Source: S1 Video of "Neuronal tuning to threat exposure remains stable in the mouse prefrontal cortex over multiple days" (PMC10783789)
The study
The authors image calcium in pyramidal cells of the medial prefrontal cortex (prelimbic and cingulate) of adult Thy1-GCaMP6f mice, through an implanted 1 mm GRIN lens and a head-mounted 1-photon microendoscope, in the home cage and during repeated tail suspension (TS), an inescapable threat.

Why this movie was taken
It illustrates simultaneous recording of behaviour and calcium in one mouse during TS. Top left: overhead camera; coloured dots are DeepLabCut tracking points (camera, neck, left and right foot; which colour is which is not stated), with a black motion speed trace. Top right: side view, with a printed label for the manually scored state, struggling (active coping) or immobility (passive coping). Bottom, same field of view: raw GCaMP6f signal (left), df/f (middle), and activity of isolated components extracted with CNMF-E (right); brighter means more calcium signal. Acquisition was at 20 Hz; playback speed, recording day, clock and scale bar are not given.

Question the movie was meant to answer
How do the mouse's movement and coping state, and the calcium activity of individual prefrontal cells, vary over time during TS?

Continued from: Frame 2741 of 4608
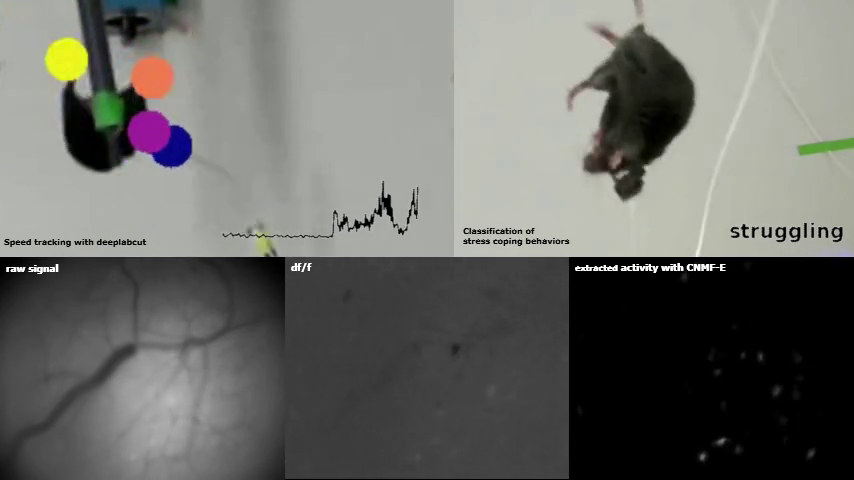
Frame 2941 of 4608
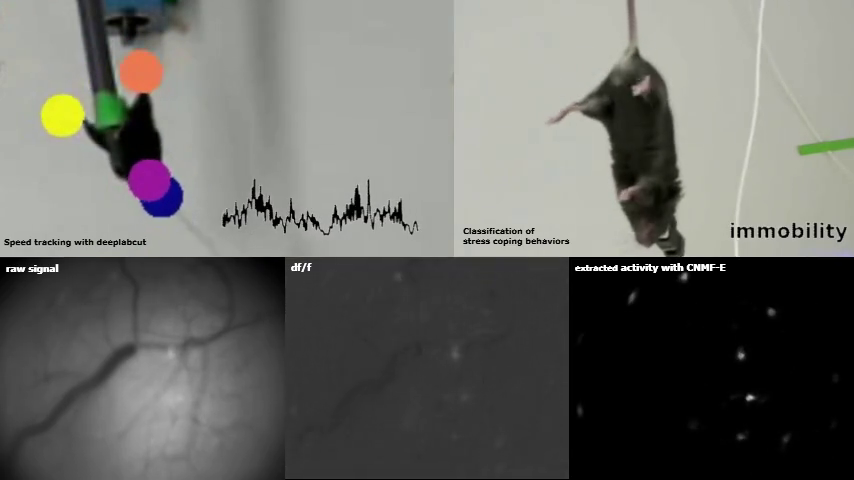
The mouse reaches the peak of this effort, keeps struggling at a lower level and then lapses into passive coping, and its prefrontal cells keep handing activity on. Speed is highest as the mouse curls deeply, when one low cell is strong; a cell above the main vessel then flares and stays bright through the curl. The low cell's presence fits my suggestion of curl-linked input, but it stays active after the trunk extends, so posture alone does not explain it.

Late in the struggle, with the trunk extended and speed already lower, cells at the edge, above the vessel and low in the group light strongly together, in the broadest response of the interval. Shared excitation therefore does not peak with speed. It fades into an unlabelled slowdown, where a different upper cell is briefly the brightest, before struggling resumes.

The spot on the vessel branch is dark through the struggle, less so in the slowdown, dark again when struggling resumes, and bright once immobility is established. At the transition its extracted neighbour lights first, while the spot is still dark. Repeated darkening in effort and recovery afterwards, seen in raw signal as well as df/f, fits a cell inhibited or deprived of input during effort.

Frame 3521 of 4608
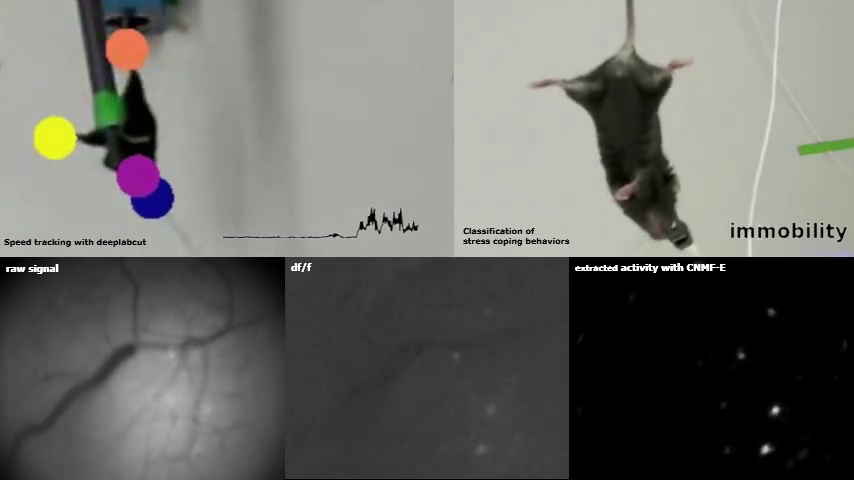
The mouse now spends most of its time in passive coping, broken by three struggles, each peaking at a lower speed than the last. All three carry struggling labels, and the last has just given way to an immobility label with the trunk extended and hindlimbs splayed. In other tail-suspension studies struggling also tends to decline with time [PMC12859488]; fatigue or a shift in coping strategy could contribute.

The prefrontal cells stay sparse and change identity from pause to pause, but passivity is not silent. Low cells dominate the first quiet period. After the first struggle, cells above the vessel branch light, and two neighbours at the vessel junction flash strongly. One of these flashes again in the longest still stretch, when speed is flat, so its firing needs no movement. During effort these junction cells are dark. An upper cell, by contrast, lights as each of the first two struggles starts and again late in the third, which fits input tied to renewed effort.

The spot on the vessel branch goes dark in each struggle, deeply in the first two, and is brighter in the pauses. The bright cell at the last burst is its extracted neighbour, which fires around effort. The spot itself therefore still favours passivity.

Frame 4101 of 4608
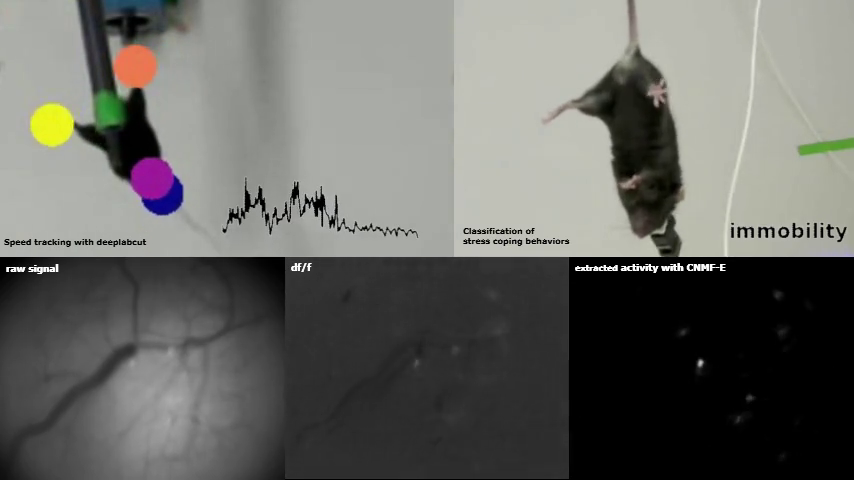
The mouse alternates between passive coping and renewed effort, so its efforts do not keep weakening, as my last note suggested. A larger struggle follows, then immobility broken by a short effort and a long flat stretch. The mouse then struggles vigorously with extensions and curls, and finally hangs extended in immobility as speed decays.

Low cells in the main group light in the first struggle and linger into immobility. A different group of low cells then takes turns flashing through the pauses, including the flat stretch, so stillness has its own recurring activity. In the last struggle several scattered cells light early; at the strongest curl one upper cell, the one that lit with earlier efforts, is very bright with few others, and few cells remain by the end. Broad recruitment is therefore not needed to sustain effort; strong input to a few cells, with inhibition limiting the rest, could explain this.

As passivity returns, the upper cell is dark and the cell at the vessel junction that fired in the preceding pauses dominates in df/f and CNMF-E. The spot on the vessel branch stays dark through the struggle and into the first moments of immobility, then becomes bright, which again fits release from suppression after effort. It was near baseline in the flat stretch, so stillness alone does not keep it bright.

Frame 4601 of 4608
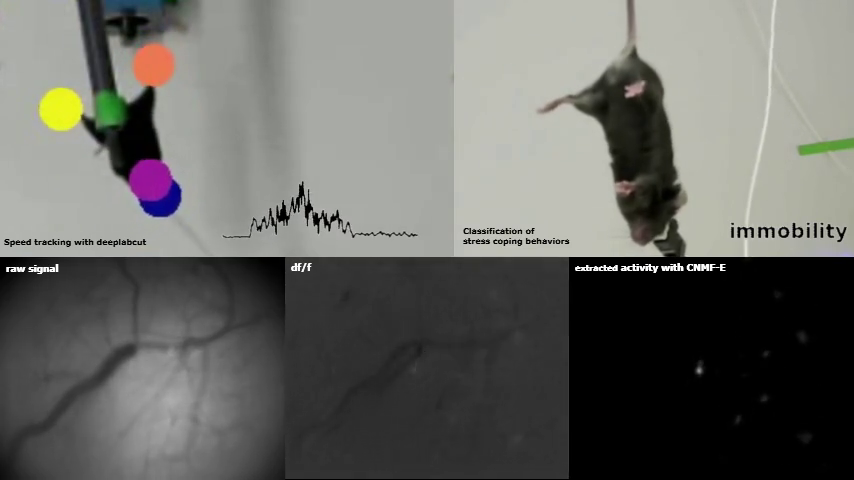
The mouse settles into a long passive spell, makes one more effort and gives up again, while its prefrontal cells change over with each state. As speed flattens under immobility, the vessel-junction cell flashes at intervals into the deepest stillness. Two cells low in the field also light then, one in separate flashes that end before movement, the other for much longer, staying lit until effort resumes. Passivity thus contains its own sequence of activity.

As the struggling label appears, and before speed has clearly risen, the upper cell that lit with earlier efforts becomes the brightest, with several others from the far edge to the low group. This suggests input at the decision or preparation to move, probably through arousal or motor-related excitation, although one cell's timing cannot show that it drives the effort. As speed climbs, only a few cells stay lit, and there is no lasting joint burst. Once immobility returns, the junction cell flashes again and a neighbour to the side becomes brighter still, before the field dims. Because the junction cell fires both after effort and through stillness, and is dark during struggling, it seems tied to passivity in general rather than to the end of a struggle.

The spot on the vessel branch goes darkest during this effort and returns to about baseline or above afterwards, again supporting suppression followed by recovery.

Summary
Prefrontal pyramidal cells admit calcium when they fire, and GCaMP6f reports it with a short lag. From other work, activating prefrontal cells can promote active coping in tail suspension [PMC11447212]. This mouse struggled for most of frames 1 to 211, then alternated between active and passive coping. A long struggle filled about frames 1473 to 1761, broken only by brief unlabelled gaps, and another about 2681 to 2929. Struggling was labelled in about 43 per cent of sampled moments before frame 3000 and 22 per cent afterwards, although vigorous effort returned around 3580, 4000 and 4510.

Sparse and changing sets of cells carried the activity. Recruitment was broader on average during struggling, and many cells sometimes lit together, as near 1713 and 2849. Those joint responses were brief and did not track speed peaks. Immobility contained its own activity, with different cells flashing repeatedly in different pauses. Shared arousal or motor input probably adds to cell-specific excitation and inhibition.

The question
The movie answers much of it for this session. Movement comes in bursts separated by flat stretches, and the labels follow speed closely, with short gaps and some brief efforts. More extracted components are bright during struggling than immobility (about 3.7 against 2.4 at one threshold), more than expected when activity is shifted in time against behaviour. After frame 481, about 19 of 59 tested components are brighter in struggling and 12 in immobility, where one or two each would be expected by chance. Coping state therefore leaves a mark on individual cells, although most vary faster than the state and few fire in every bout. A companion movie of the same paper shows population activity in the two states occupying largely different regions of a reduced space. One mouse cannot show whether any cell drives coping, neighbouring signals can mix, and the missing clock prevents firm durations.

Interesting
First, a spot on the vessel branch is bright in most immobility and falls to a flat minimum in most struggling, in raw signal as well as df/f. It lies below the dark threshold used here in 111 of 204 struggling samples and 14 of 314 immobility samples. It has no extracted component; an extracted neighbour fires on its own schedule. It is probably a cell silenced during effort, although it stayed lit in struggles between about frames 409 and 1033. Confidence is moderate to high, since the brain image hardly moves, but a local vessel change could contribute. Two-photon imaging, or silencing local interneurons, would test it.

Second, opposite cells emerge late. A cell at the vessel junction, silent until about frame 3160, then flashes strongly only in immobility. An upper cell lights at the start of many later struggles, at 4473 before speed has clearly risen. They could signal passivity and the turn to effort. Confidence is moderate for the pattern and low for the cause; aligning traces to bout onsets over repeated sessions would test it.

Third, the df/f background and vessel outlines fade steadily through the film, with no clear link of the vessels to coping state, which fits bleaching or slow baseline change. On top of that drift, the whole field brightens modestly in struggling. Diffuse neuropil activity could cause this, but blood-related changes can also raise apparent fluorescence at movement onset [PMC12119086]. Confidence in a neural cause is low; a calcium-independent fluorophore would separate them.

